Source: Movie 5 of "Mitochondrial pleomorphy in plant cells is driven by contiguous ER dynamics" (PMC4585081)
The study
The authors film living Arabidopsis thaliana seedlings with fluorescent mitochondria and ER by confocal microscopy, change light, sugar and oxygen supply, and compare wild type with mutants to ask whether mitochondrial form and the ER are related.

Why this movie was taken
It is part of the low-oxygen experiments. It shows a light-grown seedling of nmt1-2/elm1-1, a mutant impaired in mitochondrial fission. According to the text, such plants were grown on medium with 3% sugar and exposed to light for 6 h before hypoxia; low oxygen was generally made by keeping whole seedlings in water between slide and coverslip. Green: GFP targeted to mitochondria. Red: RFP retained in the ER lumen (RER). The large bright red bodies are not identified by the paper or a label. Single panel; the sequence spans 17.5 min in total, with no clock printed. Scale bar 5 µm. The tissue is not stated for this movie (mostly mid-hypocotyl in the study).

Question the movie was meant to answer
What happens, if anything, to the shape, size, number and position of the mitochondria, and to the ER, over time in this mutant under low oxygen?

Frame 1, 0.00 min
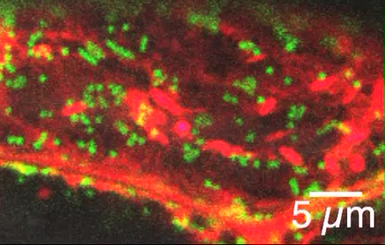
This plant cell houses many separate mitochondria in a thin layer of cytoplasm around its vacuole, interwoven with the ER. Mitochondrial number and length normally reflect a balance of fusion and fission, while motors on actin move the organelles. In Arabidopsis, ELM1 helps bring the dynamin-related protein DRP3A to division sites, so losing it typically leaves fewer, longer mitochondria. A submerged seedling under a coverslip should use up oxygen through its own respiration, which tests whether mitochondria with impaired fission change shape, and whether the ER changes with them.

Despite the mutation, the population begins mixed and largely short: many mitochondria are dots slightly under 1 µm across, with a few rods of about 2–3 µm and some clusters. That is not unusual for elm1-1, since its leaf epidermal cells also keep many short mitochondria, probably because fission is only partly blocked (PMC5666842). The prior light and sugar may favour these short forms, but one frame cannot show how they arose, nor how far oxygen has already fallen. The RFP-filled ER lies as diffuse signal through the cell and as dense bands along its margin. Mitochondria touch or overlap it in places, which shows proximity at this resolution, not membrane contact. The bright spindle-shaped and rounded bodies are probably ER bodies, dilated ER stores common in seedling epidermis, although chlorophyll-containing plastids are not excluded.

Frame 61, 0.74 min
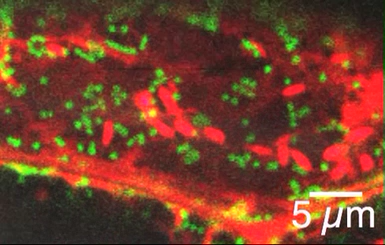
Mitochondrial transport is nearly at a standstill in this cell, while the ER is still rearranging. Most mitochondria, including the short rods and clusters near the upper margin, keep recognisable positions and shift by less than about 1 µm in 45 s, typically only 0.3 µm. In tobacco leaf cells mitochondria average almost 1 µm/s (PMC7125145). Falling oxygen and ATP could slow myosin, but without a before-hypoxia record, tethering or the cell's own state remain possible.

The probable ER bodies turn and glide a few micrometres, around 0.1 µm/s, often past mitochondria that stay put, so the two are not rigidly coupled. Dense ER also builds up at one end of the cell, through local flow or a slight focal shift.

Mitochondrial size and number show no clear trend. Near the opposite end, a curved mitochondrial profile becomes a ring about 1.5–2 µm across, either one mitochondrion curling or several small ones arranged together; fusion cannot be inferred.

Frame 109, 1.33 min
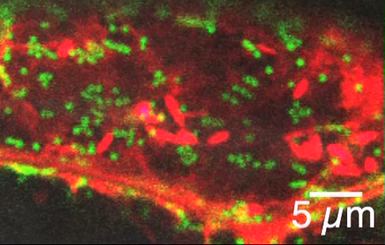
Motion within the ER continues, so the cell is not frozen as a whole: over about 35 s, three probable ER bodies toward the dense-ER end draw together into a compact group, one gliding roughly 3 µm, still near 0.1 µm/s. A thin RFP-filled strand extends from this group, and another joins a body mid-cell. This favours ER bodies over plastids, since the strands suggest continuity with the ER network. Whether the grouped bodies fuse or only overlap is unresolved. Residual myosin-driven pulling on the ER could move them, meaning ATP is probably not exhausted.

Most mitochondria still hold their places: a branched group beside the moving bodies stays put, only becoming more compact, while a neighbouring ER body swivels next to a nearly stationary dot. The earlier ring opens into a patch of separate dots, so it was more likely small mitochondria in a circle than one fused organelle. No lasting elongation or enlargement appears yet.

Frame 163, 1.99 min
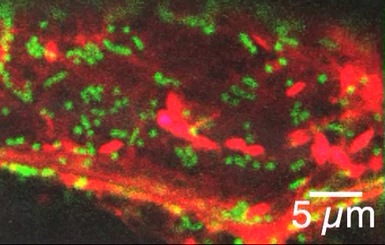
The ER is still being actively rearranged, and the probable ER bodies now separate as well as gather. At mid-cell, one body slips from the end of its neighbour and pairs with another, and the two slide from side by side into a line. The remaining bodies converge into a Y-shaped group. The compact group toward the dense-ER end also loosens, so its earlier gathering was at least partly overlap rather than complete fusion.

One mitochondrion near the tip of a moving ER body travels about 3 µm with it, near 0.1 µm/s, while the mitochondrial cluster just below stays put. My earlier note on weak coupling needs qualifying: some mitochondria may be tethered to ER or share its actin track, though most are not carried along.

Near the opposite end, a compact mitochondrial patch becomes a rod about 2 µm long. Alignment or tilting into focus could explain this as well as fusion, and the population remains mostly short.

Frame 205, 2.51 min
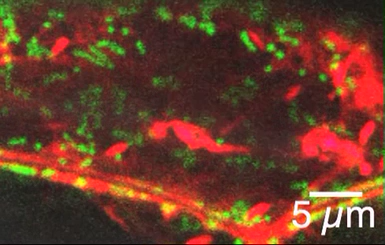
Motors can still pull ER cargo over long distances in this cell. The two probable ER bodies lined up at mid-cell glide one behind the other toward the dense-ER end and join the group there. Each covers about 5–6 µm in 20 s, or nearly 0.3 µm/s, faster than the movements noted before. Their shared path suggests an actin track with myosin, though drag by flowing ER is possible. They pass a row of mitochondria that stays in place, so weak coupling remains the rule. The merged outline need not mean membrane fusion. The mid-cell group left behind stretches into a bent, tapering form, and the dense ER opens around a gap.

Near the upper margin, a mitochondrial patch resolves into several nearly parallel rods, the longest 3–4 µm. They could be elongating or end-to-end mitochondria, or ones rotating into the plane. Interior mitochondria fade together late on, which fits a focal shift better than mitochondrial loss.

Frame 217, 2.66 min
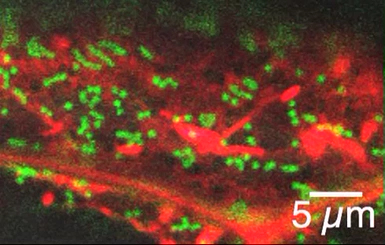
The mitochondrial population has probably changed little over these 9 s; the optical section has moved into another part of the cytoplasm. Mid-cell mitochondria sharpen where faint ones already lay, as those along the upper margin blur, so the apparent rise in number is not fission. This supports the earlier fading as a focal effect. In focus, the mid-cell mitochondria are mainly separate or clustered dots under 1 µm, with the parallel rods still in place nearby: no sign yet of general elongation despite impaired fission.

The new plane reveals an ER strand about 7 µm long joining the mid-cell group to a spindle-shaped body. Part of it was faintly visible before, so it need not have just grown, but it strengthens the case for ER bodies. The group's pointed end advances about 1.5 µm, almost 0.2 µm/s, above a stationary row of mitochondria, so ER movement persists. The dense ER at the cell end mostly fades with the focal change, which is not evidence of its dispersal.

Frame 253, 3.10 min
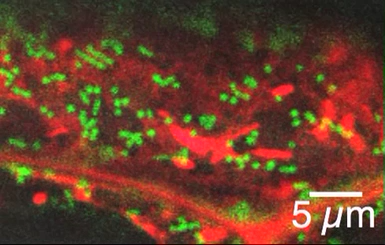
ER bodies, still probable, keep sliding past anchored mitochondria, and clustering among them proves reversible. Toward the dense-ER end, the arched group shifts across a short row of mitochondria and splays into several arms within 26 s, while the row stays put. The earlier merged outline was therefore probably overlapping bodies rather than full fusion. At mid-cell, a rod-shaped body pulls free and advances nearly 3 µm, about 0.1 µm/s, along another stationary mitochondrial row. A smaller body glides about 5 µm, near 0.2 µm/s, until it overlaps a mitochondrial cluster. Such independent, directed paths fit residual actomyosin transport better than bulk flow.

The strand to the spindle-shaped body no longer spans the gap; it may have retracted, broken or left focus, so it is weaker evidence for a lasting ER connection. One mitochondrion leaves a column of dots and moves about 1 µm with that body, suggesting selective tethering or a shared track. Its departure is separation of neighbours, not demonstrable fission. The population remains mostly short, without general elongation.

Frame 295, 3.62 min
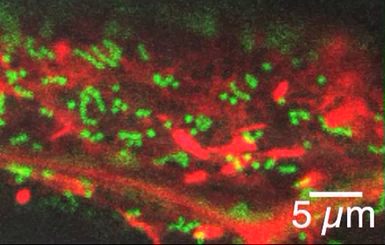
Mitochondria are drawing into chains and loops in several places, a hint of possible elongation but not yet proof of it. Toward the opposite end from the dense ER, the upper part of a double column of dots rearranges within about 10 s into a nearly closed loop 2–3.5 µm across, leaving short forms below. Beside the dense ER, separate dots become a hooked group that persists, and a row under the regrouping ER bodies now reads as a rod nearly 3 µm long. End-to-end association, fusion, or rotation into the plane could each explain this. The earlier ring broke back into dots, and most mitochondria remain short.

The mid-cell ER group comes apart: its lower arm detaches and crosses the mitochondrial row, and a spindle-shaped body becomes distinct, confirming that the group was largely overlapping bodies. Another body swivels steeply while the mitochondrion at its end barely moves, perhaps a tether or shared actin anchor. ER motility therefore continues.

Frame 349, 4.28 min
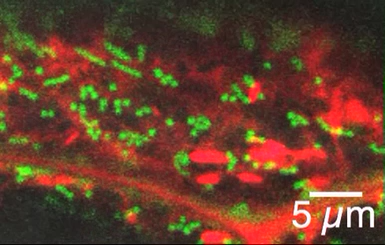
Mitochondria can still slide along one another here, so their chains and lines need not mean fusion. Along the upper margin, the stacked parallel rods glide lengthwise, briefly form an almost continuous line of 5–6 µm, then show a gap between two rods about 3 µm each. Sliding along a shared actin track fits better than fusion followed by fission, though brief fusion is not excluded. The loop lasts about half a minute before opening into an arch, a short rod and dots, and the hook beside the dense ER becomes a compact clump, so neither was a lasting fusion product. The gathering as a whole does hold: some 42 separate profiles remain, against about 55 at the start, with total mitochondrial area unchanged.

At mid-cell, ER bodies swing nearly parallel to the cell's long axis, while others overlap again into one mass; mitochondria below largely stay put. The smaller body drifts, then jumps about 1.4 µm in 7 s toward a stationary mitochondrial cluster. The mitochondrion at its end travels about 2 µm overall alongside it, so selective tethering or a shared track now looks more likely than the fixed anchor I suggested.

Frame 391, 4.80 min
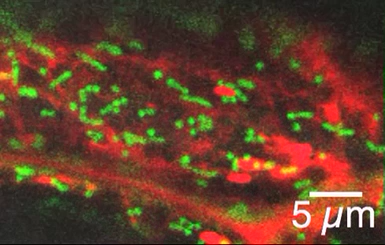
Transport on this cell's tracks runs in both directions at once. At mid-cell, the neighbouring probable ER bodies slide 3–4.5 µm toward the dense ER at a fairly steady 0.1–0.2 µm/s, and the leading ones overlap the larger mass. Over the same 30 s, the ER body in the upper mitochondrial cluster swivels and moves nearly 3 µm the opposite way. Opposed movement fits actomyosin hauling better than bulk flow, so ATP is probably still available.

Mitochondria respond individually. A short upright column stays put as an ER body passes it, whereas an arc behind that body uncurls into a thin line about 2.5 µm long, perhaps drawn out by a tether. Upper-margin rods glide about 4–5 µm along one line, the longest mitochondrial runs so far, although most mitochondria still shift less than 1 µm in this time. A branched group resolves into a rod and a separate dot; overlap coming apart explains this as readily as fission. General elongation is still absent.

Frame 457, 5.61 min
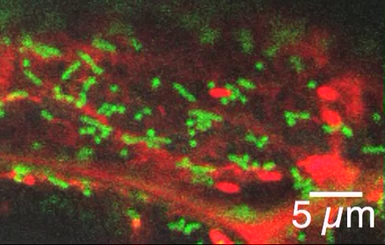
ER bodies, still probable, are again hauled toward the dense-ER end and shed from one another, while the mitochondria beneath mostly stay anchored. The body over the lower mitochondrial row withdraws about 3–4 µm in 9 s, near 0.4 µm/s, uncovering dots that keep their places. One spindle then separates below the row, the larger mass draws back 3–4 µm into the dense ER, and another spindle drifts over 1 µm the other way. Fast, opposed movement this far in implies that ATP still supports motors.

Mitochondria make new associations locally. Near the dense ER, a dot closes on a neighbouring rod by 5.21 min and remains beside it as a branched profile; at mid-cell, a thin rod slides about 1 µm into a cluster. Docking, overlap or fusion could explain either. Toward the opposite end, arcs and dots line up along an ER strand, nearly continuous around 5.3 min, then partly regroup into clumps. A shared actin cable seems likelier than lasting fusion there. Elongation is only beginning: mean profile length is about 1.6 µm, against 1.4 µm at 4.8 min, and half the profiles are still dots.

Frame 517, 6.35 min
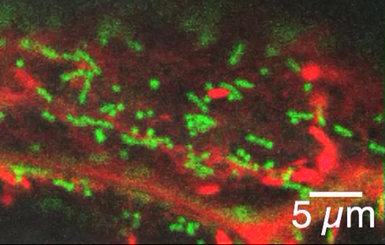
ER bodies, still probable, disentangle beside the dense ER, which shows that much of the large mass was overlap rather than fusion. Over about 15 s the mass narrows and puts out an arm, then separates by 6.2 min into a curved body about 5 µm long and a shorter body trailing back toward the mitochondrial row. The arm's bend suggests pulling at one end, probably by myosin. The nearby diffuse ER thins, by flow or a focal shift.

Mitochondria increasingly line up end to end. The mid-cell V-shaped group straightens by 5.9 min into a rod about 2.5 µm long that lasts to the end of the interval. Toward the opposite end, stacked short forms become a beaded line of 4–5 µm, and separate rods converge into a branched array. The beading favours alignment, but fusion is possible. The central cluster also tightens as a rod slides about 1.5 µm toward it. One mitochondrion overlaps an ER body, then remains as that body fades from focus, so lasting attachment looks doubtful there.

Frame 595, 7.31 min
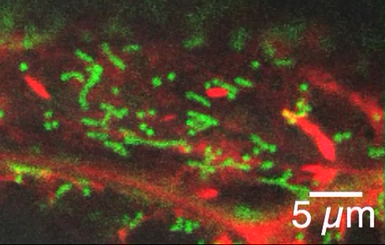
Mitochondria now form the longest smooth profiles so far, so local elongation in this fission-impaired cell becomes more plausible. At mid-cell, a beaded row narrows by about 7.0 min into a thin line that reaches nearly 6 µm and lasts to the end of the interval. Fusion, or stretching along an actin track, could produce it, but tightly aligned mitochondria remain possible. Toward the opposite end, the branched array releases separate rods yet leaves a sinuous profile about 4 µm long. Many dots persist, so elongation is not general.

The curved ER body, still probable, straightens and disengages from the mass beside the dense ER by 7.15 min. Its free tip advances nearly 3 µm, about 0.05 µm/s, onto a mitochondrial group that tightens but hardly travels: contact or overlap, without evident towing. As the ER mass draws back, a branched mitochondrial profile about 4.5 µm long is exposed below; part was previously hidden, so not all of that length is new. The ER body in the upper mitochondrial cluster stays put, perhaps anchored.

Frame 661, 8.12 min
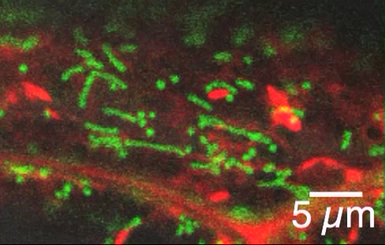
Mitochondria form an even longer line, and the speed of its assembly argues for alignment or stretching rather than growth. The compact mid-cell cluster holds until about 7.7 min, then within 8 s spreads toward the neighbouring V-shaped group as a nearly continuous line 7–8 µm long. At first the line dims at several points, as rods laid end to end would; these dips are weaker by 8.0 min, although its terminal dot looks separate again by the end. Alignment along actin, perhaps followed by fusion, fits this better than one folded mitochondrion pulled straight. The nearby 6 µm line has now lasted about a minute, consistent with long mitochondria in this fission mutant, but the sinuous profile resolves into diverging rods, so it was probably at least partly overlap.

The large probable ER body slides about 4 µm away from the dense ER, past mitochondria that barely travel, further evidence against towing. It narrows around them, then shortens, perhaps two bodies overlapping. The ER mass it left splits into two bodies, then one draws out into a thin arch reaching the other, supporting a deformable ER link, although an out-of-plane strand could appear similarly.

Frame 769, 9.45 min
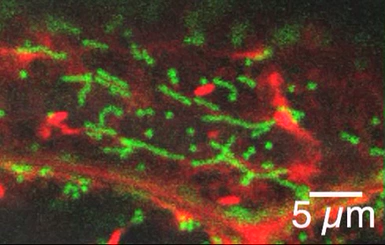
Mitochondrial elongation is becoming a trend here, although reversible joining still accounts for part of it. The 6 µm line has lasted since about 7 min, which favours a truly long mitochondrion, as expected when fission is impaired. At mid-cell, dots and short rods link from about 8.5 min into a branched, nearly continuous array some 10 µm long. Fusion is possible, but one matrix marker cannot distinguish it from touching ends. Toward the opposite end, two rods form an arch, part, then rejoin, showing how temporary such contacts can be. Nearby, another rod bends into a hook, and one glides about 4 µm toward mid-cell.

The probable ER bodies still move: one slides over a mitochondrial dot that hardly shifts, so overlap again does not mean towing. Near the dense ER, the thin arch disappears and RFP-filled ER extends between the upper body and the lower ER by 9.45 min. This strengthens the case for ER continuity, though strands entering focus could contribute.

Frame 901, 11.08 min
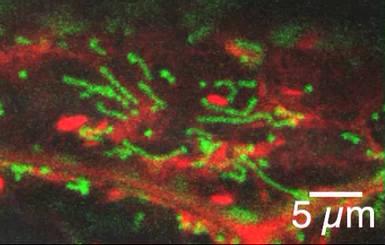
Long mitochondria now make up much of this cell's population, and several behave as single flexible organelles, strengthening the case for real elongation. At mid-cell, the line that assembled near 7.8 min bends into a smooth wave and straightens again at about 7 µm without breaking, while short rods slide on and off its end. The separate 6 µm line, present since about 7 min, also stays whole and sags into a shallow V. Toward the opposite end, rods curl into a loop 3–4 µm across by about 10.1 min; it tightens, opens, and gives way to a fan of rods, some over 4 µm long, converging on a diffuse ER patch that appears there, perhaps along shared actin cables.

The branched array was partly temporary contact: one side contracts into a clump, while the other leaves a thin thread about 6 µm long, probably stretched. Dots persist.

The ER column near the dense-ER end narrows to an arched strand by 9.99 min, then disappears as RFP-filled ER spreads several micrometres into mid-cell among the mitochondria, though some may be entering focus. The ER bodies at the opposite end compact into one spindle, so ER remodelling continues late into this treatment.

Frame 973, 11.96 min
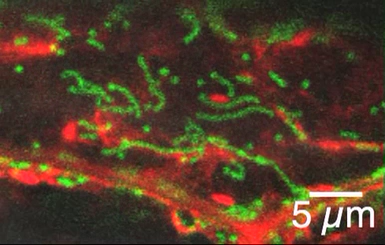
Mitochondrial elongation in this fission-impaired cell is now sustained. The 7 µm mitochondrion at mid-cell only undulates, and its neighbour, briefly wrapped around a nearly stationary ER body, relaxes into a wave about 5–6 µm long beside it. In the former fan, two rods come into line by 11.22 min and stay joined as one hooked profile about 5 µm long. Below, a mitochondrial clump spreads along an ER band, bridging the thin thread and the sinuous rod into a nearly continuous course of about 17 µm by 11.96 min. That is too fast for growth, so existing mitochondria were probably stretched, aligned or joined; fusion remains unproven.

The ER changes too. The spindle at the opposite end rounds up and curves around short mitochondria by 11.5 min, then shrinks or leaves focus, as a deformable ER compartment could. Near the dense-ER end, dense ER moves several micrometres toward that end; behind it, a mitochondrial clump becomes a 3–4 µm line aligned with an ER strand, suggesting a tether or shared actin track.

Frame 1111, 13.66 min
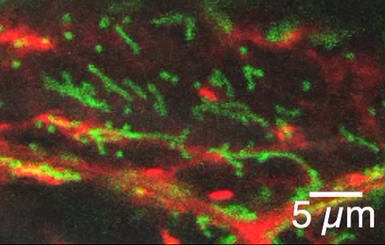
Mitochondrial joins in this cell keep proving reversible, even though long forms persist. The 17 µm course holds together to about 13.1 min, then opens a gap of 2–3 µm by 13.66 min; one part stays stretched along the ER and the other bows into an arch, each about 10 µm long. Separation of touching mitochondria fits better than division in this fission mutant, though elm1-1 cells retain some fission (PMC5666842). The hooked profile comes apart by 12.25 min, so its two rods were probably only touching. The 7 µm mitochondrion and its wavy neighbour meet at one end, then tangle into a branched array, so their individual lengths are no longer readable.

Near the opposite end from the dense ER, the ER cupped around short mitochondria stretches by 12.8 min into a band several micrometres long, with mitochondria lying lengthwise within it. Shared actin cables could align both, as could tethers. Above it, loops collapse into a sheaf of roughly parallel rods, while the mid-cell ER body merely swivels.

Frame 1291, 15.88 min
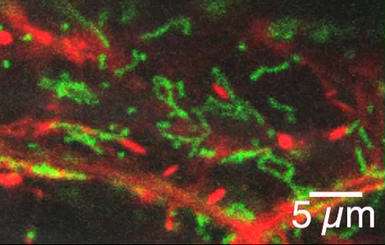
Long mitochondria in this fission-impaired cell now mostly fold rather than lengthen, as flexible tubules would when pulled or released. The roughly 10 µm arch flattens by 14.4 min, then its end nearer the dense ER crumples from about 15.1 min into a loop some 3 µm across, with no evident break. Mid-cell rods likewise gather into a triangle and curl into a loop with a tail, although crossing rods could look closed. The V-shaped group straightens by 14.77 min into a rod over 4 µm long that persists.

Joining remains reversible: near the upper margin, two rods form a hooked line by 15.51 min and part within 22 s. The other half of the former 17 µm course also splits; one piece joins curved mitochondria around an ER patch.

ER remodelling continues. Irregular ER becomes a compact, rounded probable ER body by 14.77 min, while a spindle apparently emerges from an ER strand and glides about 4 µm, near 0.2 µm/s. Motors therefore probably still have ATP.

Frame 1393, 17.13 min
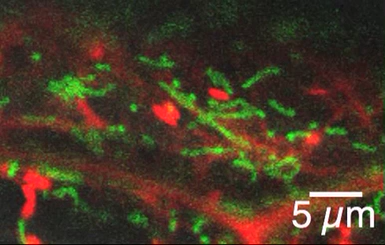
Mitochondria draw into a long diagonal line while an ER body travels beside them, on a parallel course rather than the same one. At mid-cell, the mitochondrial loop with a tail and the triangle open by about 16.1–16.3 min and draw into a line along a diagonal ER strand, some 10 µm long at the end. Probably several mitochondria are aligned or stretched; assembly within a minute argues against growth. Folding is thus reversible, while the loop on the other side of mid-cell persists.

From about 16.1 min, a large probable ER body leaves the upper-margin ER and glides about 10 µm in roughly the direction of that diagonal at about 0.15 µm/s, changing outline as it goes. Once the line has formed, the body's centre stays about 2 µm to one side of it. Parallel actin cables in one cytoplasmic lane could guide both, but a single shared cable is not shown. Two mitochondrial dots it overlaps are left behind, so there is no general towing. Myosin probably still has ATP.

Elsewhere, an ER rod 3–4 µm long appears between two mitochondrial groups, which hardly travel, and another ER body extends into a bent column. The late dimming of upper-margin organelles is probably a focal shift.

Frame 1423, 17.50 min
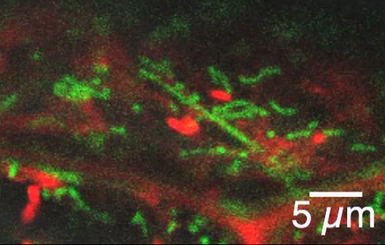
Mitochondria in this fission-impaired cell end the movie drawn into long forms, still bending and regrouping. The diagonal line persists and smooths, with a stretch about 7 µm long lacking obvious breaks. By 17.5 min, rods meeting its upper end extend the course to about 13 µm, through alignment or entry into focus rather than growth. Beside the stationary ER spindle, neighbouring rods close into a narrow loop about 4 µm long. The loop near the diagonal's lower end, by contrast, loses its outline as diffuse ER strengthens there, by rearrangement or focal change.

The large probable ER body turns and slides about 2 µm, near 0.1 µm/s. Mitochondrial signal overlaps it throughout, so one mitochondrion may travel with it, unlike the dots left behind earlier.

Compared with the initial dots, elongation is real but incomplete and accompanies lasting ER motility. Without a matched oxygenated control, low oxygen remains a plausible, unproven cause.

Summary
Mitochondria and ER share the thin cytoplasm of this cell, where motors on actin probably move both, while fusion and fission set mitochondrial length. With ELM1 impaired, fission should lag, yet mitochondria begin mostly as dots under 1 µm, with some 2–3 µm rods (0–2.7 min). Most stay within 1 µm of their place for 45 s at a time while the probable ER bodies glide, overlap and separate at about 0.1–0.4 µm/s. From about 3.6 min, mitochondria form chains and loops; many are reversible, but the number of separate profiles falls. By 5.6 min short rods and clusters are common. A smooth profile nearly 6 µm long appears at about 7 min, and a second, about 7 µm long, assembles end to end at 7.8 min; both persist for minutes and bend without breaking. By 11 min long forms make up much of the population; afterwards they fold, straighten, join and part. By 17.5 min a line of about 13 µm, probably several mitochondria, crosses mid-cell. Diffuse ER spreads among mitochondria around 11 min, and ER bodies still travel at 16–17 min, so motors probably retain ATP.

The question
The movie answers this partly. The direction of change is clear: dots and short rods give way to mixed forms at 5.61 min, then to long, flexible mitochondria at 11.08 and 17.50 min. Separate profiles in the cell interior fall from about 55 to 40 at 5.6 min and about 30 after 11 min, and mean profile length roughly doubles, while total mitochondrial area and tubule width (near 0.6 µm) hardly change until focus worsens at the end. Mitochondria therefore join or gather; they do not grow, swell or disappear. Overlap counts as joining here, so the true number may be higher. The paper's cell recorded after nearly 45 min of hypoxia (Movie 6) has mitochondria 2–3 µm thick, so swelling of that kind is absent. Mitochondria also redistribute into lines, loops and clumps, often along ER. Bright ER bodies in the interior fall from about nine to between two and six, mostly by 5–6 min, and the dense ER at one end is gone by 10 min; a focal shift at 2.6 min and a roughly 40% dimming of RFP, probably bleaching, account for part of this. The authors' caption reads the sequence as aggregation and fusion. Persistent, unbroken lines support some fusion, but one matrix marker cannot prove it, and several long courses came apart. The movie does not show that low oxygen causes the change: oxygen is unmeasured, and there is no matched oxygenated or wild-type cell.

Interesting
First, probable ER bodies slide past mitochondria that mostly stay behind, and one glides about 10 µm after 16 min while another near mid-cell stays put. Their transport may be regulated separately and still energised. I am confident of the motion, less so of the cause. Labelled actin, myosin inhibitors and an ATP sensor would test this; an ER-body marker or mutant would check identity.

Second, mitochondria line up within seconds, often along ER strands (5.3, 7.7 and 16 min), and some lines then persist; the 7 µm one begins with dim junctions that weaken soon after. Alignment might promote fusion; confidence is moderate for alignment, low for fusion. In fusing protoplasts, mitochondrial fusion did not need actin polymerisation but was reduced by myosin inhibitors (PMC8196625). Photoconverting the matrix of one mitochondrion would show whether contents mix.

Third, a thin thread about 6 µm long ends in a thicker portion at 11.08 min. It could be a mitochondrion pulled out by a tether or, with fission impaired, a division that stalled. This is speculative. Imaging DRP3A with an outer-membrane marker, with and without actin disruption, could separate these.

